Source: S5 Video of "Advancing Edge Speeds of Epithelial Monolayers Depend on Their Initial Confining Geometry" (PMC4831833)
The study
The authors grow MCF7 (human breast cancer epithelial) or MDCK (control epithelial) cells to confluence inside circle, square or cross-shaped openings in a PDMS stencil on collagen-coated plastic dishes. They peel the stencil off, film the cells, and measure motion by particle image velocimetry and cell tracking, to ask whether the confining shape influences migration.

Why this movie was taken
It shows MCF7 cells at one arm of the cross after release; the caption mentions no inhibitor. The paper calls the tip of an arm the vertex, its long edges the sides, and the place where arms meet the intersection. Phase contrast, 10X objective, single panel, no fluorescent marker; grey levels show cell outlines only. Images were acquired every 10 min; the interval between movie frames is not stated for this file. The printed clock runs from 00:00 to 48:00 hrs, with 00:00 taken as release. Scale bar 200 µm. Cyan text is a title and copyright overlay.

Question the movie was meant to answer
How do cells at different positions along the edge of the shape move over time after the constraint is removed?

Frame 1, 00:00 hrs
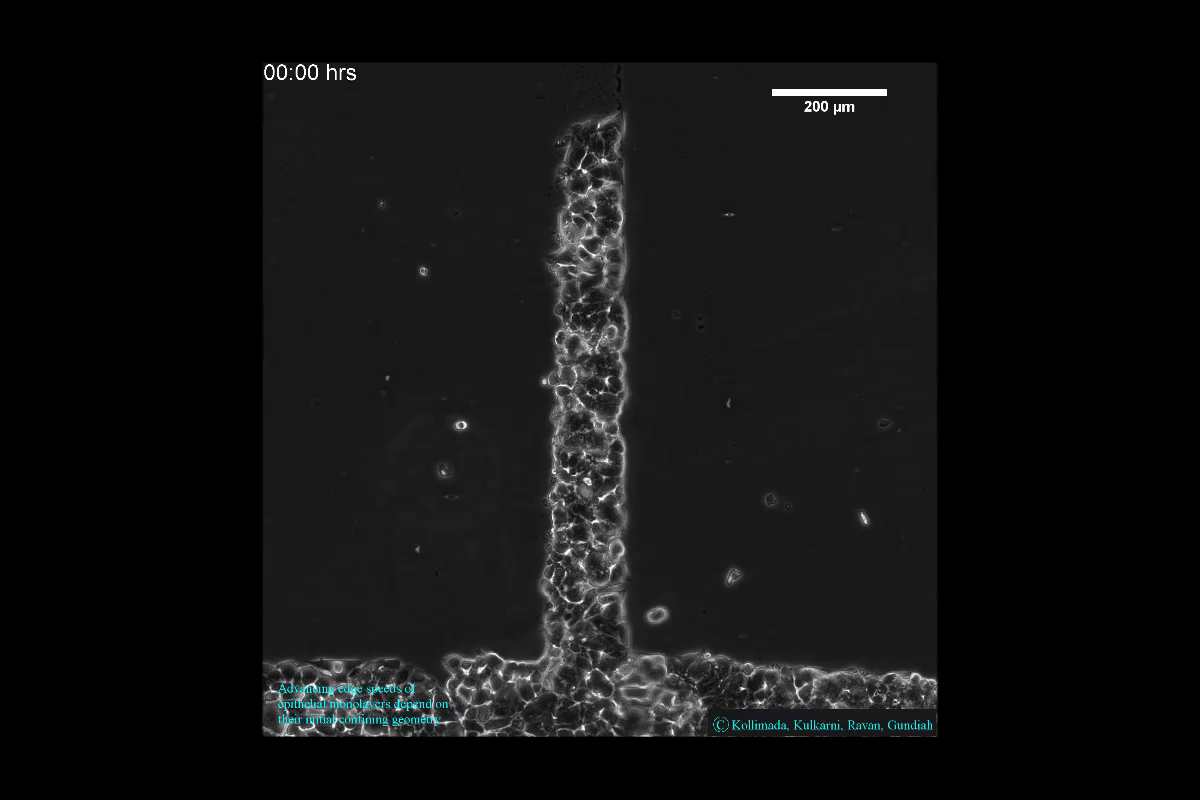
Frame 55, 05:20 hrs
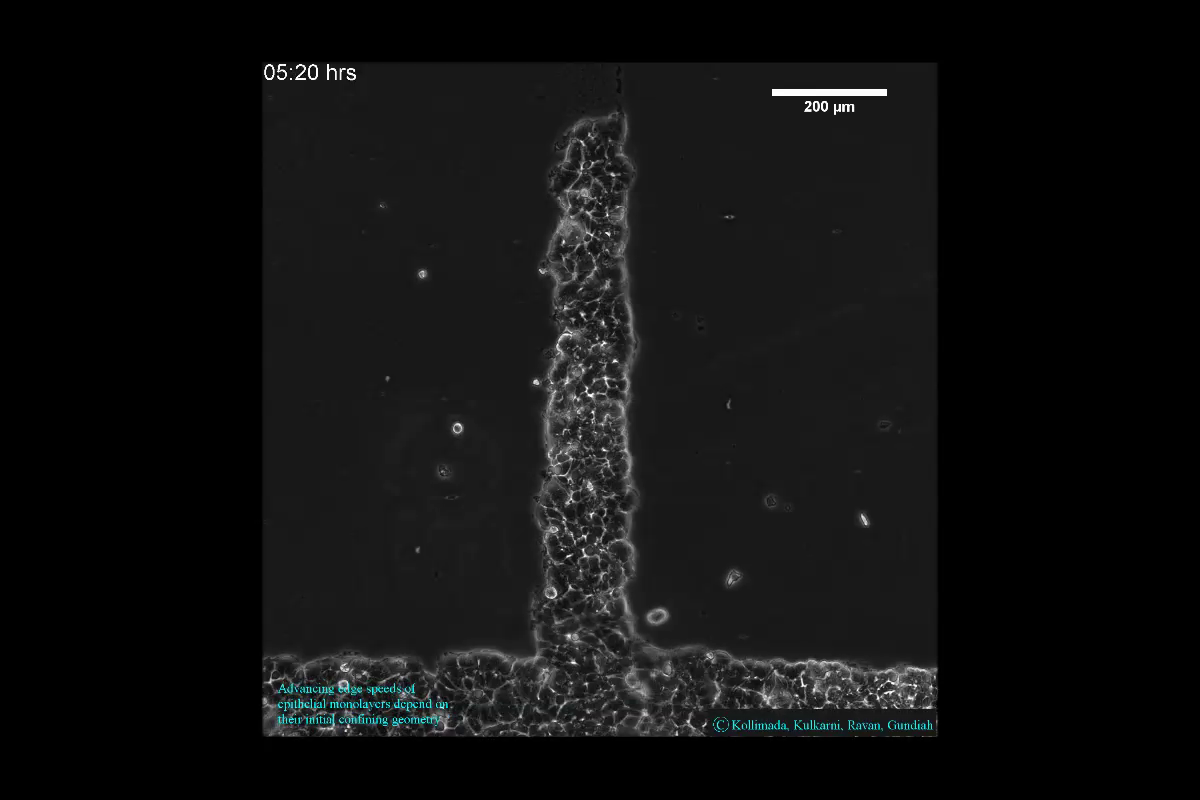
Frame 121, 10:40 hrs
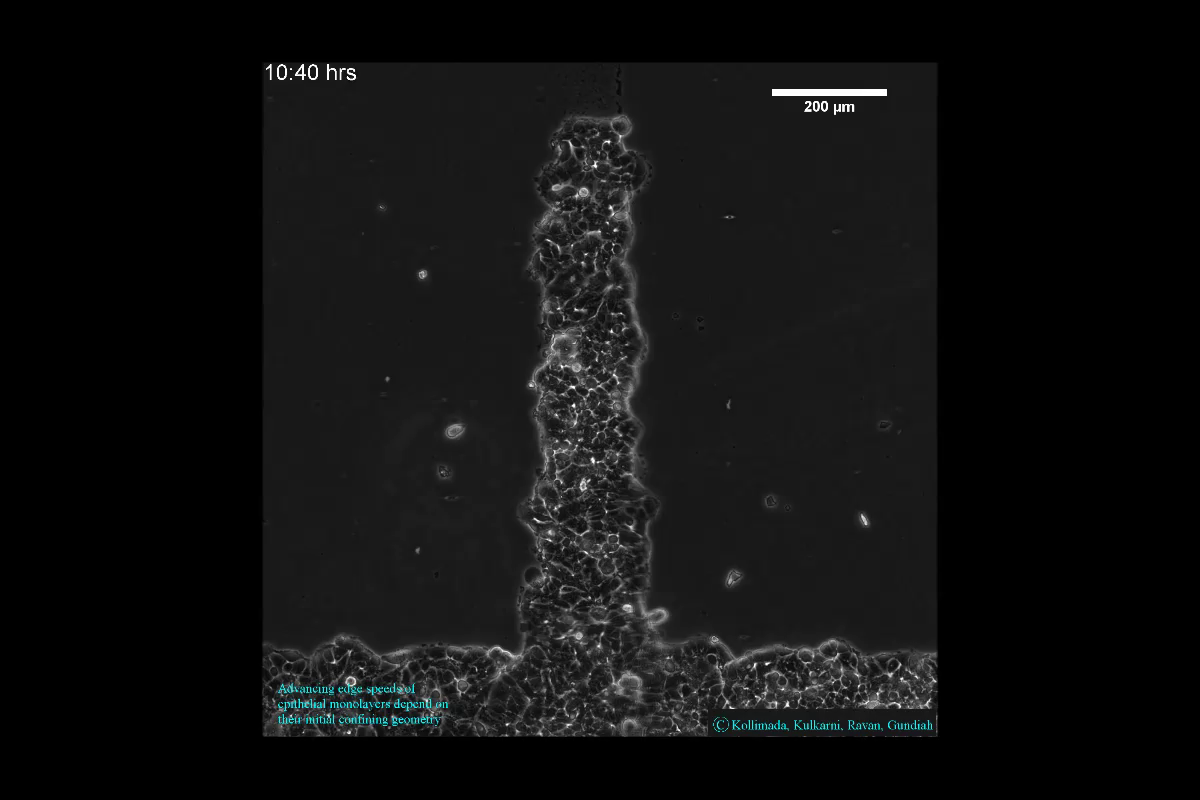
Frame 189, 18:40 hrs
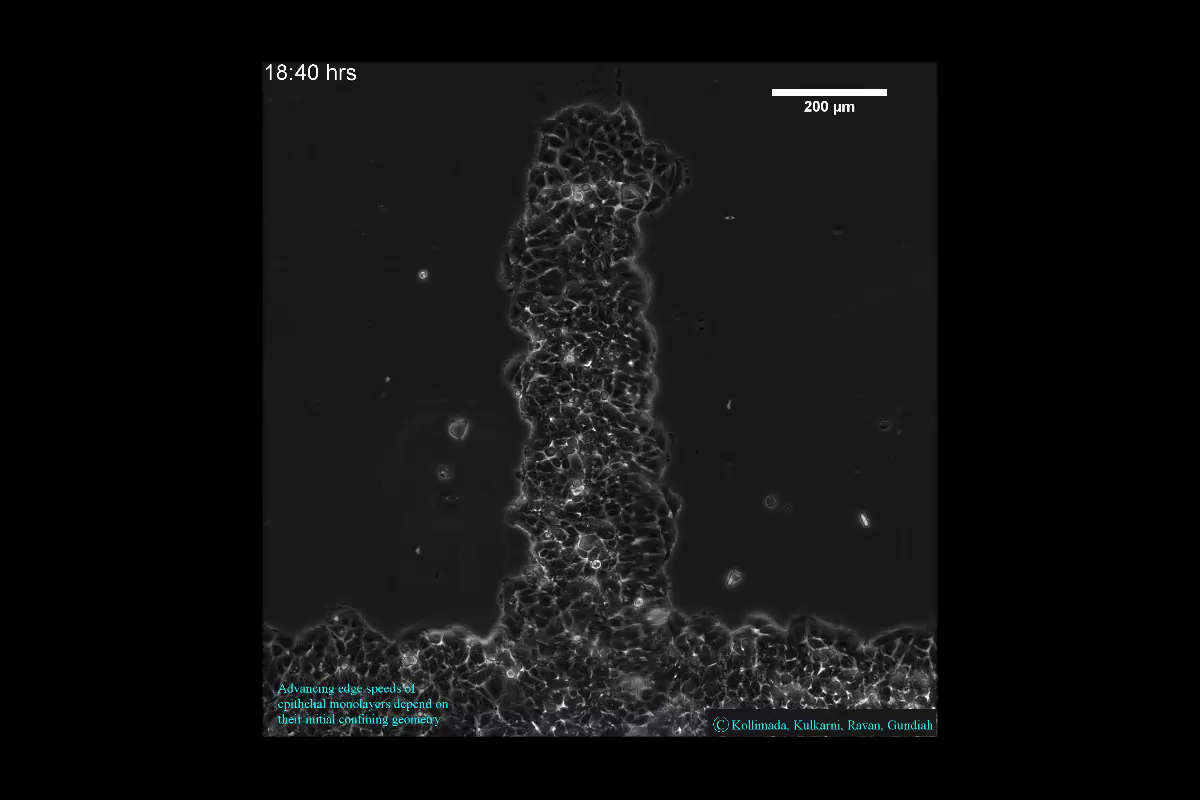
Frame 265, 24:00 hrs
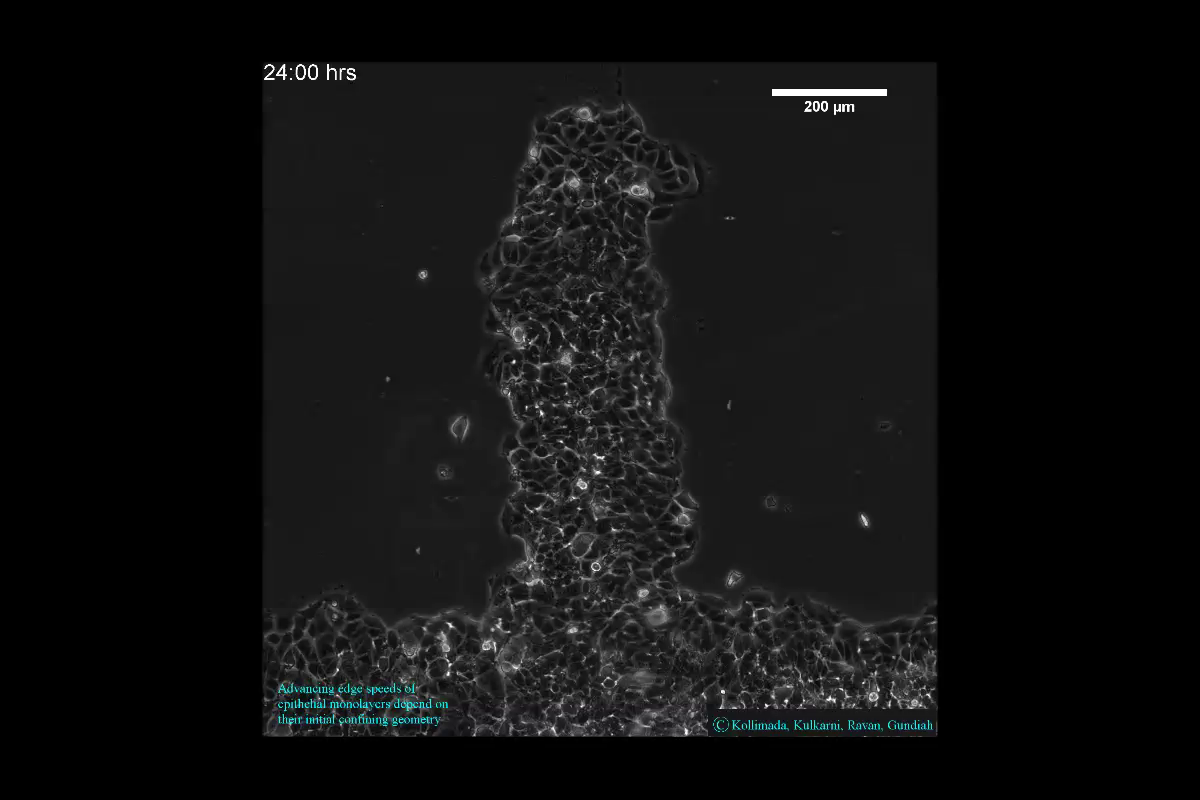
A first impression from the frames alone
The vertex, with the most free space, barely advances while the sheet fans out sideways behind it. Seen: over 48 h the arm about triples in width, but the tip gains only tens of micrometres. The tip cells are not inert: they become broad and thinly outlined, and the shoulders beside them advance. Known: in other epithelial gaps, convex or protruding edges can lag. Inference: convex curvature, too few follower cells behind a narrow tip, or tension around the end could block net extension even though the cells can spread. The faint track beyond the tip, possibly stencil residue, could equally make the substrate there poor, and one arm cannot separate these explanations.

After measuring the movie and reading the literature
Arm tip stalls while its sides spread
When one narrow strip of breast cancer cells was released, its sides spread outward by 120-210 micrometres in two days but its end moved forward by only about 37, which is a result the paper itself reports.

The cause of the tip lag is untested: arm width, tip curvature, coating and tension were not varied, and no such test can be run on these files. What is seen is clear and already published.

In the one MCF7 arm of this movie, the sides advanced 120-210 µm in 48 h while the tip edge advanced about 37 µm; width at mid-arm went from 150 to 469 µm. Drift was at most about 4 µm and the file has 19 distinct images. The tip crept forward unevenly and did not stop.

A lag appears in 3 of 3 arms measured, each in a different condition. In MDCK (S7, 16 h) the tip moved 82-90 µm and the sides 156-212 µm, depending on threshold. With blebbistatin (S8), the tip did not advance (-5 to -7 µm with a round cell excluded), while each side gained about 67 µm. The one square corner opened (S3) moved 166 µm along its diagonal, against 156 and 196 µm for the sides; this shows no strong lag, though a mild one is possible.

The shape of a narrow end is the best explanation, at about 65%. S7 lags with no visible residue ahead of its tip. Two measurements speak for some contribution of residue in this arm: a speckled track continues beyond the tip, and from 24 to 48 h the front rose 14 µm on the track against 21 µm beside it. Yet the front beside the track was slow too, so residue alone is not well supported. Tension remains open: the paper's text finds no actin cable in MCF7, but Fig 8A shows a bright actin line along part of an arm end at release. Blebbistatin slows everything and so tests this poorly. Curvature and follower supply cannot be told apart.

The paper reports the finding as its main result. It cites this movie and Fig 2C for minimal vertex movement and gives vertex speeds 64% below the sides. Figs 4C and 5C plot speeds and tracks, and Fig 3D shows the velocity field of what looks like this arm. Ravasio et al. reported in MDCK gaps that edges where tissue protrudes advance more slowly and halt until neighbours catch up. The source also cites a report of the opposite trend.

Nothing biological is left as new. The remaining point is a caveat: the track beyond this vertex is not mentioned in the text read, so this arm alone is imperfect evidence for curvature.

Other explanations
1. Residue or damaged coating beyond the tip, as main cause in this arm: about 20%. FOR: visible track; tip-to-side ratio is lower in S5 (0.22) than in S7 (about 0.4-0.5, another cell type and duration); slightly slower advance on the track than beside it (14 versus 21 µm). AGAINST: the front beside the track is slow too; S7 lags without visible residue. The flanks are coupled to the strip, and invisible residue is possible.
2. Actin or myosin tension at the tip edge: about 15%. FOR: Fig 8A, an MCF7 arm end at 0 h, shows a bright actin line along part of its end edge, despite the paper's statement that no preferential boundary actin is seen. This is one fixed image and may be ordinary cortex. AGAINST: blebbistatin did not free the tip in 1 of 1 arm, but it slows all regions, so this is a weak test. Tension itself is untested.
3. Drift, held frames or threshold: excluded for S5.
4. Fewer divisions at the tip: untested, no nuclear marker.

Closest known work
Nearest: PMC4831833 (source, opened): same movie and same result, with regional statistics; it attributes the lag to sharp convex shape and discusses neither residue nor follower supply.
PMC4510701 (Ravasio 2015, passages opened): in MDCK gaps, edges where tissue protrudes advance more slowly and prominent ones halt until neighbours catch up. Same direction; differs in gap closure, cell type and duration.
Not opened, abstract openings only: PMC12527913 (convex crawling versus concave purse-string); PMC7498264 (edge speed independent of initial conditions in millimetre sheets). The source cites Rausch et al for higher motility at convex curvature, the opposite trend; not found or opened.
Left as new: no biological result; only the unmentioned track beyond this tip.

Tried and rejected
First S5 segmentation: leaked along the dark line, and its drift box caught moving cells; discarded. S7 highest threshold: mask failed at 16 h, giving a false tip value of -313 µm; discarded. S8 tip retraction of about 49 µm: an artefact of a round cell touching the starting mask; with it excluded the tip moves -5 to -7 µm. Drift as cause: rejected. Residue as sole cause: not supported but not excluded. My first draft called tension unlikely from the text alone; Fig 8A makes that weaker.

